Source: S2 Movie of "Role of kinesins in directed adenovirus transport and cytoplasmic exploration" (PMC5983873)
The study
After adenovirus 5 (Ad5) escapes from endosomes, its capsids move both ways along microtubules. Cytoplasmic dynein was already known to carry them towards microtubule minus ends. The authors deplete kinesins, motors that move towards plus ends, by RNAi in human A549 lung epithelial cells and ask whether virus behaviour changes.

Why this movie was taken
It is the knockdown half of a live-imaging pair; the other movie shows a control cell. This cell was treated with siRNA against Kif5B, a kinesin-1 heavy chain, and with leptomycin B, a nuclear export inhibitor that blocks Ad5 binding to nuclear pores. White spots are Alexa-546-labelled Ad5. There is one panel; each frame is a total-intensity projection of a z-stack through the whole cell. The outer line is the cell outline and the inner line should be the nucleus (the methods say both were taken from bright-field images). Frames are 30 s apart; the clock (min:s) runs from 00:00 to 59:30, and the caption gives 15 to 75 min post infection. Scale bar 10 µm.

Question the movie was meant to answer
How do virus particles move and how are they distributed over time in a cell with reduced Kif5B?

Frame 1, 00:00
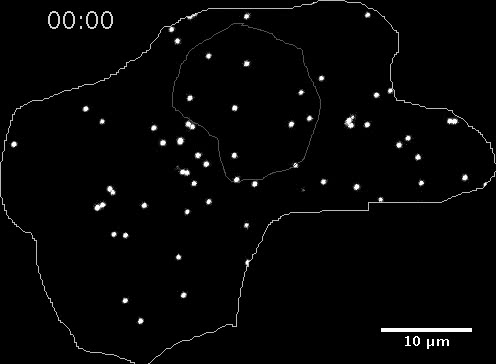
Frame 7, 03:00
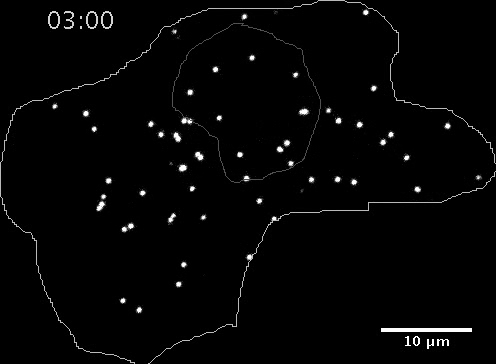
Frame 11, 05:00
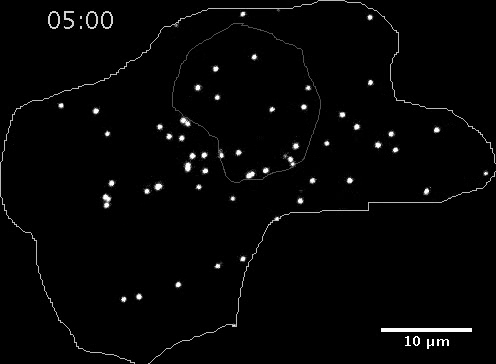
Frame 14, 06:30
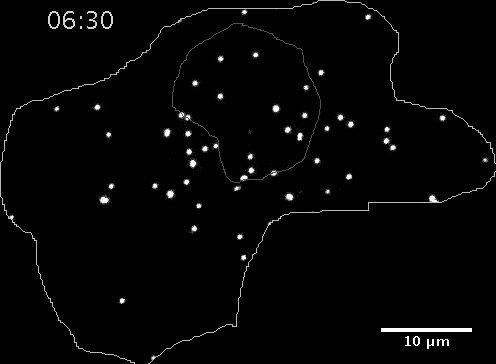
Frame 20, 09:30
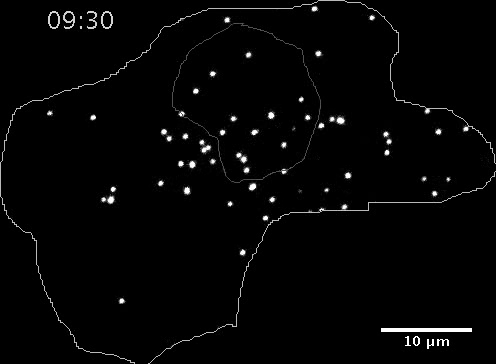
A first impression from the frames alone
Net inward redistribution without an inward bias in the measurable runs. Frames: spots lie on average 6.5 µm outside the nuclear outline at the start, 3.6 µm at 41:00–48:30 and about 4 µm at the end, yet 30 s steps over 1 µm split almost evenly between inward and outward. Such steps are also rarer here (about 7%) than in the control cell (about 13%), which shows no lasting inward shift. Inference: the shift may come from selective retention after random arrivals, from slow creep below 1 µm per frame, from rare long inward runs that matching misses, or from preferential loss of peripheral spots. 'Less outward pull' is therefore not the only reading of a Kif5B-depleted cell; a change in capture or processivity would also fit. One cell per condition limits this.

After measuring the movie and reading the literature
A small inward bias moves the virus inward
In one kinesin-depleted cell the virus particles gather near the nucleus although single half-minute jumps look almost evenly split, most likely because a slight early inward preference adds up over minutes, as the source paper already shows with faster imaging.

Adenovirus capsids move both ways along microtubules. The first reader saw this Kif5B-depleted cell gather its capsids near the nucleus while long jumps split evenly, and doubted an inward bias.

The gathering is real in this one cell: mean distance from the nuclear outline falls from 6.35 to about 3.2 µm, mostly as the lower-left lobe empties, while the one control cell returns to its start. Unbiased simulated walks do not do this. Long steps are about half as common as in control.

The even split is also real, but it is a weak test. A simulated tilt that moves the mean by about 2.2 µm leaves 53.7% of all long steps inward, and 56.8% of those starting outside the nucleus; the cell shows 52.2% and 56.6%. Over 8 min, 21 of 24 net moves above 2 µm are inward, against 29 of 58 in the control. Three results restrain this. The same selection gives about 60% inward without any bias. With the strictest linking the count is only 8 of 11. In the last third of the movie it is 2:2. A constant tilt also underestimates the early shift. So an early inward bias is the best reading, at about 70%, not a proof.

Other readings do less well. Early redistribution occurs at a constant spot number, and loss alone produces no early shift in simulation. Spots near the nucleus are not slower than those far out, and slowing them in simulation barely moves the mean, which speaks against retention by slowing. A directional form of capture stays open. Later, total spots fall from 59 to 42 without a gain near the nucleus; net crossing and disappearance contribute similarly, within counting error. Spots dim and the exterior is blanked, so that loss need not be biology.

The source paper already holds the answer: net inward movement in 13 of 23 depleted cells against 2 of 24 controls, inward runs longer than outward ones, frequencies of about 48% and 44%, and no clear bias after 30 min. Near-symmetric adenovirus runs were known before. What was seen here is positions and displacements; the motor cause is untested in this movie. Only the late peripheral loss is left over, in one cell and without a known cause.

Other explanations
1. Preferential peripheral loss. Loss-only simulation from frame 40 leaves no early shift (+0.04, -0.02) and reaches at most -1.69 µm while dropping to 36 spots; the real early shift is -1.78 at constant number. As sole cause about 5%. As contributor after frame 40 about 60%: >5 µm spots fall 23.5 to 10.8 while 0-5 µm stays 20.7 and over-nucleus falls 14.7 to 10.1; bookkeeping gives 9 spots by net crossing of 5 µm and 9 by net disappearance at two link limits, within counting error. Dimming and the blanked exterior with a fixed outline are non-biological sources; excluding edge spots leaves 5.09 to 2.86 µm.
2. Retention near the nucleus after random arrival. Retention by slowing is contradicted: long steps near the nucleus are at least as common as far out (0-2 µm 12.8%, 5-12 µm 10.3%, >12 µm 9.7%), and halving or quartering mobility within 5 µm in simulation shifts the mean only -0.25 or -0.51 µm. Retention that biases the direction of return is not separable from an inward bias. About 10% as main cause.
3. Slow creep. Steps <=1 µm starting >5 µm out average -0.018 µm, control -0.020; <0.3 µm steps sum to -0.40 µm per spot. Minor.
4. Drift. Small-step mean dx, dy about 0.001 µm; translation rejected. Retraction of the lobe under a fixed outline is untested (no bright field).
5. Chance: null SD 0.54 µm; rejected within that simplified model.

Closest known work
PMC5983873 (opened) is nearest: same experiment, nearly balanced run frequencies, longer inward runs, net inward redistribution; differs in using 23 frames/s and many cells. PMC2789326 (opened by passage): adenovirus 2 in HeLa, centre- and periphery-directed lengths and velocities almost symmetric; no Kif5B depletion in the passages read. PMC3185697 (opened by passage): dynactin supports adenovirus motion both ways and nuclear localisation; a different perturbation. PMC8826800 (abstract opening only): capsids reach the MTOC in enucleated cells. Left as new: only the late peripheral loss in this one cell, cause unknown.

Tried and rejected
Transport/turnover split: 25-84% depending on link limit, not used as a verdict. Single-step isotropic null: no class of steps clearly biased. Crossing flux at 5 and 12 µm: below counting error. Treating 50% as the null for 8-min moves: rejected after simulation gave about 60%. Retention by slowing and loss alone: do not reproduce the early shift. First detection counted outline pixels and was replaced. Model limits: step sizes from tracked data, no confinement or pauses; 4 runs per model in a check-40 per bias in a check with 3 re-tracked.

